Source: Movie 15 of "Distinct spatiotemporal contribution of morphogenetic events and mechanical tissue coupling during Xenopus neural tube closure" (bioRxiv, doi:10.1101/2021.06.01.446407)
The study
The authors film living Xenopus laevis embryos at neurula stages, track single cells, and combine this with morpholino knockdowns and light-triggered ATP release to study the neural plate and the surface ectoderm beside it during neural tube closure.

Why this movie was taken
It is part of the work on how the surface ectoderm behaves in the intact embryo. This tissue has a superficial epithelial layer and deep cells beneath it. The caption mentions no knockdown or drug. It is a single greyscale panel in which cell outlines are visible; the fluorescent marker is not stated for this movie (a membrane marker is likely). Coloured dots are tracking marks added by the authors: magenta for deep surface ectoderm cells, green for superficial ones. The medial side (towards the midline) is to the left. Confocal imaging, 10X objective according to the methods; one frame every 3 min, 21 frames. No clock or scale bar is visible in the frames supplied.

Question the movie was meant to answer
How do deep and superficial surface ectoderm cells move, relative to each other, during neural tube closure?

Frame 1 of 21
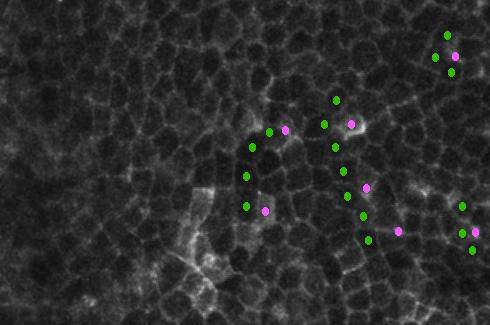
The surface ectoderm of this neurula embryo is a two-layered sheet beside the neural plate. Its superficial cells form a polarised epithelium sealed by apical junctions, and beneath them lie deep cells that are less epithelial and contact neighbours and matrix. As the neural folds rise and converge, the ectoderm must shift medially to follow them and finally cover the closed tube. It is unclear whether the layers travel as one, with the superficial sheet carrying or being carried by the deep cells, or whether one layer advances over the other. Tracking neighbours from both layers tests this: locked layers would keep their spacing, whereas independent movement would separate them.

At the start, the superficial cells form a continuous, closely packed polygonal mosaic, with no gaps or obvious wound. Seven deep cells are tracked, several recognisable as brighter, hazier profiles among the sharper superficial outlines, probably because they carry more marker. Each starts just lateral to its tracked superficial companions, so a faster deep layer would have to catch up with and pass them. The medial tissue is blurred, perhaps because it curves out of focus towards the neural fold. One frame cannot reveal movement or tension.

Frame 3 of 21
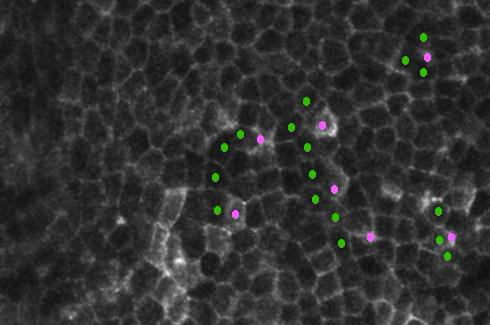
The two layers of surface ectoderm are moving medially together so far. Over about six minutes the tracked deep and superficial cells advance by nearly the same amount, roughly one superficial cell diameter, at a fairly steady pace. The deep cells remain lateral to their superficial companions; small changes in spacing go both ways, and at least two deep cells lag slightly. No deep cell has begun to overtake.

The superficial mosaic stays continuous, with no obvious gaps, so its cells seem to be carried as a coherent sheet rather than crawling individually. The untracked bright cells nearer the midline shift by a similar distance, so much of this is movement of the whole tissue. A pull from the converging neural fold would fit, but in Xenopus migrating deep cells have also been proposed to pull the superficial layer medially (PMC5106510), and embryo rotation or drift could contribute. Shared drift would not hide a difference between layers, but six minutes is too short to exclude a slow one. Moving together does not show which layer, if either, is pulling.

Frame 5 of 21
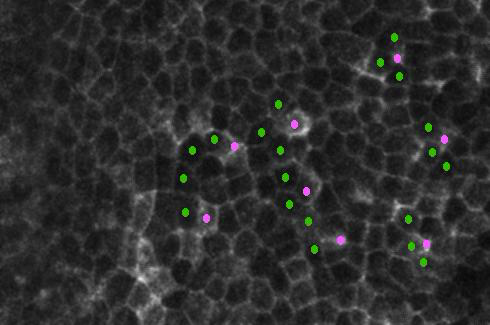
The two layers are still travelling medially together, as if mechanically coupled. Over these six minutes the tracked deep and superficial cells again advance by nearly the same average distance, about one superficial cell diameter, with no stall or burst. Spacing changes remain small and in both directions: the deep cells nearest the midline fall slightly behind their superficial companions, while some farther lateral gain a little. These differences are close to tracking error and do not yet show one layer sliding over the other.

The leading superficial cells move slightly farther than those in the middle of the tracked field, so the sheet may be stretching a little between them. That would fit a pull from the converging neural fold, but tissue curvature could mimic so small a difference. The superficial mosaic remains continuous, and neighbouring cells largely stay together, which argues against extensive intercalation so far. An eighth deep cell with three superficial companions is now tracked on the lateral side, adding another local comparison.

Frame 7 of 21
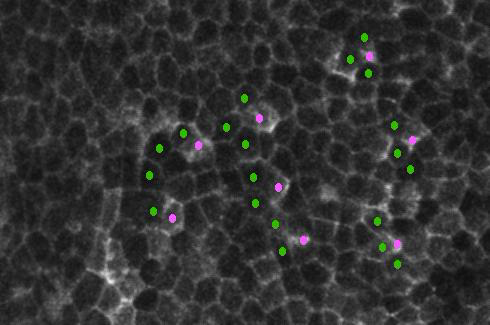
The surface ectoderm is still moving medially as one coupled tissue, and both layers speed up together. Deep and superficial cells each advance by the same average distance, slightly more than one superficial cell diameter, and both go faster in the second three minutes, when they cover about two-thirds of a diameter, than in the first. Untracked bright cells nearer the midline speed up equally, so a shared pull from the converging neural fold could explain this, but so could a shift of the whole embryo.

The mark on one mid-field deep cell drops behind its two superficial companions, but the cell's bright body stays level with them, so this is mark placement rather than lag. Its neighbour closes a small part of the gap to its own companions, perhaps because its visible profile broadens medially. There is no sign yet of coordinated sliding.

The leading superficial cells no longer outpace those in the middle, which weakens my earlier suggestion of stretch toward the fold. The sheet does spread by about two per cent along the midline axis, while superficial neighbours stay largely in contact.

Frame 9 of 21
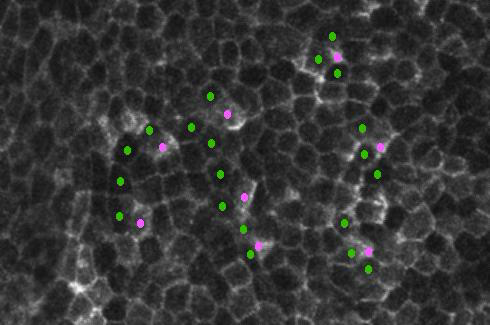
The two layers still move medially as one coupled tissue, and one deep cell becomes much more visible between its superficial neighbours. On average both layers advance slightly more than one superficial cell diameter at a fairly steady pace, so the earlier quickening has not built up. In the middle of the tracked field, one deep cell that had shown only a thin bright strip along a superficial junction now shows a triangular profile about twice as large, wedged between the superficial cells. Its mark jumps toward its two companions, but the centre of its bright body keeps its distance from them, so it broadens rather than overtakes. It may be pushing up between superficial cells, as deep cells do when they intercalate radially in this epidermis during neurulation (PMC5483018), though a focus change could also expose more of it.

A neighbouring deep cell looks narrower, with a brighter lateral edge. Its mark shifts parallel to the midline, but its body moves with the sheet. The remaining deep cells keep pace or lag slightly, so there is no coordinated sliding of the layer.

The superficial mosaic stays continuous, and its tracked cells spread apart by about three per cent parallel to the midline, too little in six minutes to establish tissue extension.

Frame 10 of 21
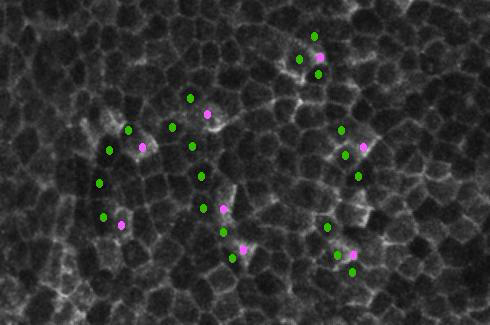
The two layers keep moving medially together, and more quickly. In three minutes the deep and superficial cells advance almost equally, each by roughly two-thirds of a superficial cell diameter, against about half in most earlier intervals. Untracked bright cells move by a similar amount, so the quickening belongs to the tissue as a whole. A stronger pull from the neural fold would fit, but so would embryo drift, and one interval cannot show that it will last.

The deep layer gains nothing overall. The mid-field deep cell with the newly broadened, triangular profile falls very slightly behind its two superficial companions, which fits a cell that has changed shape in place rather than one overtaking the sheet. The mark on its neighbour jumps parallel to the midline, but that cell's bright edge mainly travels medially with the sheet, so the jump is mark placement rather than migration.

The superficial mosaic remains continuous, with most neighbours retained.

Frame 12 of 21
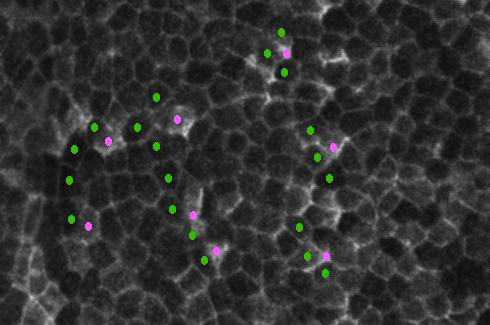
The two layers remain coupled, and the surge of the last interval has not lasted. Over six minutes the deep and superficial cells each advance about one superficial cell diameter, with both slowing slightly in the second half. A sustained increase in pull from the neural fold is therefore unlikely; a brief tug or embryo drift would explain the quickening better.

The deep layer still gains nothing overall. The mark on one mid-field deep cell falls behind its superficial companions by a fraction of a cell, but its bright body trails by less than a tenth of a diameter, too little to show slack between the layers.

Cells of both layers nearest the midline advance slightly farther than the most lateral ones, reviving the possibility of slight mediolateral stretch. A medial pull would do this, but curvature or rotation could contribute. The superficial mosaic stays continuous and its neighbours largely keep together, so the sheet accommodates the movement without obvious tearing or extensive rearrangement.

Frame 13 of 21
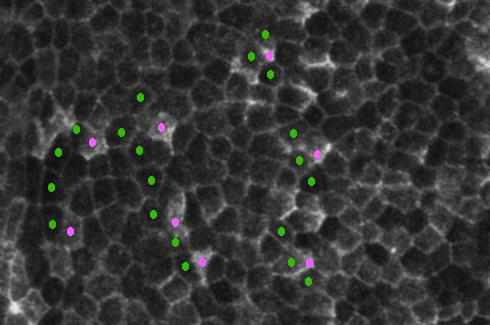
The two layers again travel medially as one, slightly faster than in the last three minutes. Deep and superficial cells each advance by about three-fifths of a superficial cell diameter, short of the earlier surge. A change this small, shared across the field, could come from the neural fold's pull or from a shift of the whole embryo, and does not show a sustained acceleration.

The deep layer still gains nothing. One mid-field deep cell's mark falls behind its superficial companion, but its bright body loses less than a tenth of a diameter, which is close to tracking error. The mediolateral stretch I raised before gets no support among the tracked cells, since the most medial and most lateral superficial cells advance almost equally.

The whole field also shifts along the midline axis, probably because the embryo moved, but the cells at one end shift farther and spread the group by about two per cent. This could be slight elongation of the tissue or an effect of curvature. The mosaic remains continuous, with tracked neighbours largely retained.

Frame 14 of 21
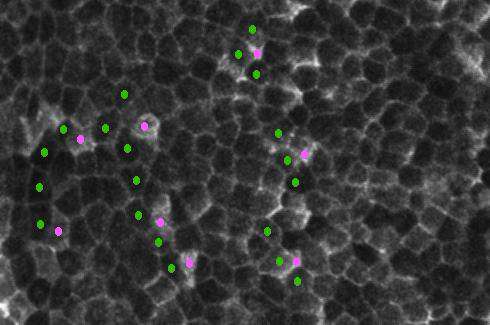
The two layers remain coupled, but the pace eases again: over three minutes deep and superficial cells each advance medially by slightly more than half a superficial cell diameter, almost identically on average. This fits uneven transport of the whole tissue, with pulsed pulling by the neural fold or embryo drift still possible causes.

In both layers, mid-field cells advance slightly more than those nearest the midline, so the tissue between them shortens by a few per cent at most. This gives mediolateral stretch no further support, and the shared pattern suggests that the layers transmit local movement to one another.

One mid-field deep cell gains about a tenth of a cell diameter on its superficial companions. Its bright outline looks rounder and more compact, but advances less than its mark, so a shape or focus change probably explains part of the gain. Elsewhere deep cells mostly keep pace, and the superficial mosaic remains continuous, with neighbours retained.

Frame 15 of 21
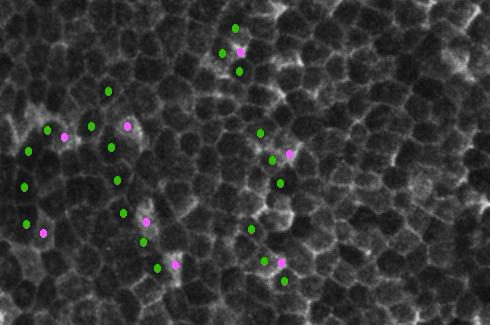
The two layers remain coupled and hold the pace of the last interval: in three minutes deep and superficial cells each advance medially by slightly more than half a superficial cell diameter, with nearly equal averages. Untracked bright cell borders farther laterally move about as far, so the deep layer is being carried with the tissue, or moving in step with it, rather than advancing beneath it.

Cells of both layers toward one end of the midline axis advance roughly a tenth farther than those toward the other. Because deep and superficial cells share this gradient, local motion probably passes between them through adhesion; uneven neural fold convergence along the axis or slight embryo rotation could cause it.

The deep cell that looked rounder last time is again hazier and less compact, so that rounding was brief and may have been a focus change. Superficial neighbours stay in contact, without visible gaps.

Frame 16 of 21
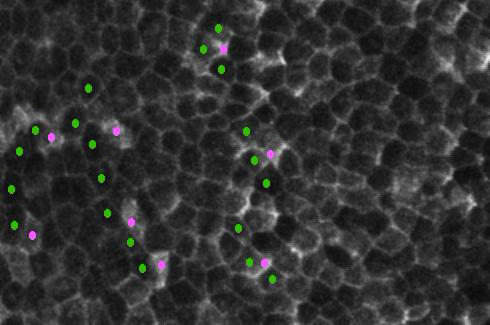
The two layers still move medially as one tissue at an almost unchanged pace, each averaging slightly more than half a superficial cell diameter. Superficial cells nearest the midline advance roughly a fifth less than those farther lateral. The tissue between them therefore shortens by a few per cent, which again gives no support to a simple stretch toward the fold. Medial cells could be meeting resistance there, or moving onto a curved surface that foreshortens their movement.

One mid-field deep cell, now elongated, begins to fall behind its companions: the centre of its bright body loses somewhat more than a tenth of a diameter and its mark more. Two lateral deep cells seem from their marks to gain, but their bodies keep pace with the superficial outlines. Some local slack between layers is likely for the first cell, without directed sliding.

The uneven advance along the midline axis persists and grows. The bodies of the lateral deep cells show it as strongly as the superficial cells do, so the layers share even this local difference in pace. That fits mechanical coupling, though curvature or rotation would also affect both layers alike. The superficial mosaic remains continuous.

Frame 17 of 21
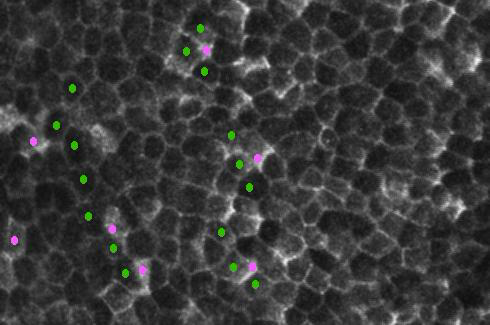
The two layers remain coupled and keep almost the same pace: over three minutes deep and superficial cells again each average slightly more than half a superficial cell diameter medially. The more medial tracked cells no longer lag; in both layers they advance as far as the lateral ones or slightly farther. My suggestion of lasting resistance near the fold is therefore weakened, and the earlier shortening looks like a brief fluctuation in the tissue's pace.

Two lateral deep cells seem to lose about a tenth of a cell diameter on their companions, but their bright edges travel nearly with the sheet, so mark placement probably explains most of it. The mid-field deep cell that fell behind is no longer marked, though its hazy body persists lateral to its former companions.

Both layers also spread by about two per cent along the midline axis, which fits slight shared elongation, though curvature or rotation could produce it. The superficial mosaic stays continuous.

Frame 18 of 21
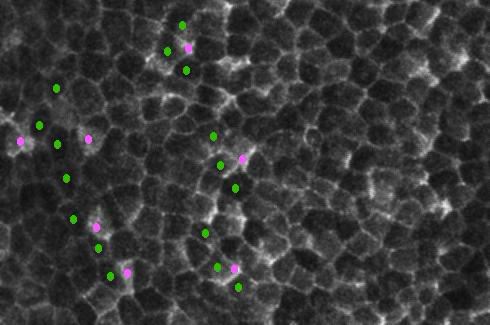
The two layers remain coupled, but the deep cells lose a little ground. In three minutes the superficial cells again average slightly more than half a cell diameter medially, while the deep cells average a few per cent of a diameter less. Most of that shortfall comes from the most medial deep cell and one farther lateral, which fall behind nearby superficial cells by about a tenth of a diameter, so it is close to tracking error and does not show the layer sliding.

The mid-field deep cell that fell behind earlier is marked again. Its body, now broader and more clearly outlined, has not regained its lost ground and still trails its nearest superficial companion by about one diameter. Its slack therefore looks lasting, probably because its contacts with the overlying cells shifted rather than stretched and recoiled; the broader outline could be spreading or a focus change.

The superficial mosaic stays continuous, its cells again advancing farther toward one end of the midline axis.

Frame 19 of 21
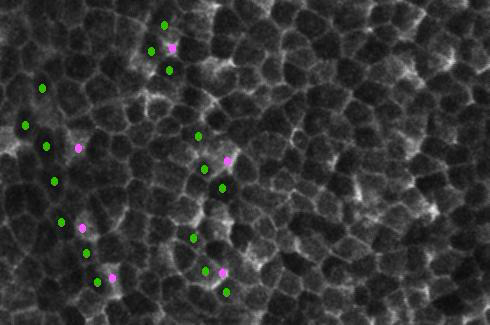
The two layers remain coupled, and the slight deep-layer deficit of the last interval has not grown. In three minutes the tracked deep and superficial cells each average slightly more than half a superficial cell diameter medially, effectively the same. The shortfall was therefore probably tracking noise rather than the start of sliding.

The mid-field deep cell that had lost ground keeps pace but does not recover it, which supports a lasting shift of its contacts. Its mark jumps parallel to the midline, but its body hardly does, so this is not migration. It is hazier again, so its earlier broader outline was probably a focus change rather than spreading.

Both layers again advance farther toward one end of the midline axis, by roughly a third, and spread along that axis by about two per cent. Uneven neural fold convergence with slight elongation would fit, as would rotation or curvature. The superficial mosaic stays continuous; the most medial deep cell is leaving view.

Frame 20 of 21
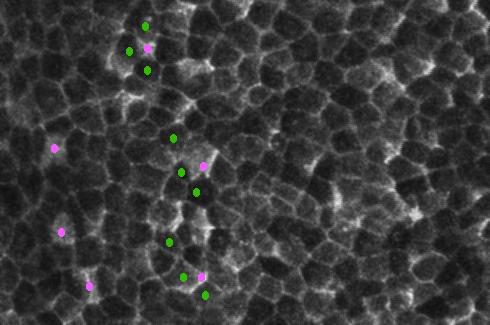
The two layers make their fastest step of the movie so far, still together. In three minutes the tracked deep and superficial cells each advance about four-fifths of a superficial cell diameter, against about half in the preceding interval. Untracked cells across the whole field jump by nearly the same amount at once. A sudden shift of the embryo or an irregular interval could do this as well as a stronger pull on the tissue, so the step alone is not evidence of a contraction.

The layers do not separate even during this step. Among the lateral groups, where both are still marked, the deep cells' bodies keep pace with the superficial outlines around them. The marks of two deep cells show small opposite gains and losses, but their bodies do not, so this is mark placement. The companions of the medial deep cells are no longer marked, so those cells can be judged only against surrounding borders, with which they keep pace.

Advance is nearly uniform along the midline axis, so the steep gradient of the last interval does not hold, and the tissue spreads along that axis by nearly two per cent. The superficial mosaic stays continuous and neighbours remain in contact, consistent with strong coupling but not revealing which layer, if either, drives the movement.

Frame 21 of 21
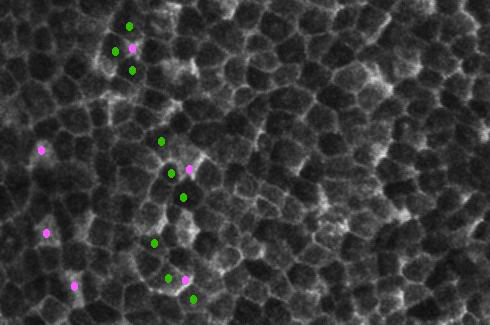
The two layers end the movie as they began, carried medially together. After the last fast step the pace falls back, and over these three minutes superficial cells average about half a cell diameter. Two lateral deep cells seem from their marks to gain slightly, but the bodies of the lateral deep cells keep pace or trail their companions by a few per cent of a diameter, so no deep cell is overtaking. Superficial cells advance almost equally along the midline axis, which gives no sign of a locally stronger pull.

Over the hour the tissue has travelled roughly ten to eleven cell diameters, yet the deep cells gained or lost only fractions of one on their superficial neighbours, and the mosaic stayed continuous. This supports strong coupling between layers, probably through adhesion, with local slack. A pull from the converging neural folds would explain the transport, and so would migration of the deep cells carrying the superficial sheet, since tightly coupled layers need not separate whichever one pulls. Without a fixed landmark, embryo drift remains possible, and the driving layer unidentified.

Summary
The surface ectoderm is a superficial epithelium, sealed by junctions, over less epithelial deep cells. During neurulation it must move medially to follow the converging neural folds.

Over 60 min, the tracked cells of both layers travelled together, roughly ten to eleven superficial cell diameters medially, usually at about half a diameter per 3 min. The pace rose briefly at about 18, 27 and, most strongly, 57 min (about four-fifths of a diameter), always in both layers and across the whole field, so shifts of the embryo may explain these steps. The superficial mosaic stayed continuous, so its cells were carried as a sheet.

Small changes between intervals added up. By 48 min the mid-field superficial cells spanned about 30% more along the midline axis, as the sheet spread by one to two per cent in nearly every interval. The distance from them to lateral cells grew by about 15%. Surface curvature may explain some of both.

The layers are probably coupled by adhesion. Fold convergence could pull them, or migrating deep cells could, as proposed earlier for Xenopus (PMC5106510).

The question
Deep and superficial cells move medially together, and no tracked deep cell overtakes its superficial companions. The movie answers the relative-movement question clearly for the tracked cells. In the group toward one end of the midline axis, a deep cell and its three superficial companions travel about eleven diameters between frames 1 and 21, differing by less than a fifth of one. The other groups keep similar company, with one deep cell falling back by about half a diameter. Several apparent gains and losses are shifts of the tracking mark that the cell body does not share.

The movie answers why they move only partly. It cannot identify the driving layer or prove adhesion: coupled layers would stay together whether the fold, the deep cells or both pulled. In a companion recording, tracked surface ectoderm moved roughly half as far in a Shroom3 morphant as in a control, which fits a contribution from neural plate constriction, but that is one embryo of each. Embryo drift is not excluded here, and only eight deep cells are sampled.

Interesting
1. Superficial cells spread apart along the midline axis (frames 1 to 17), and one lateral trio ended about 40% farther apart (frames 5 to 21). Between the mid-field and lateral groups the area grew by about 45% by frame 19, with roughly a fifth more outlined cells and each cell's apparent area nearly a fifth larger. Both cell spreading and added cells or rearrangement may contribute. The separation is fairly certain, but its cause is not. Segmenting cells on a curvature-corrected 3D surface, with junction ablation to measure tension, would test this.

2. One mid-field deep cell fell back by about half a diameter and did not recover (frames 14, 17, 19). Contacts between layers may turn over locally without uncoupling the tissue. I am moderately confident, because the body lags as well as the mark, though it also changed shape. Mosaic cadherin labelling or knockdown in deep cells, with 3D tracking, would test it.

3. Another mid-field deep cell grew from a small spot at a superficial junction (frame 1) to a triangular profile wedged between superficial cells (frame 9), and stayed wedged there to frame 21. Two other deep cells also showed enlarging profiles. They could be intercalating radially, as precursors of multiciliated cells do during neurulation (PMC5483018). The enlargement is clear, but confidence in the cause is low, because a change of focal depth could expose more of a cell that stays deep. Z-stacks with an apical junction marker and cell-fate reporters would show whether they reached the surface.

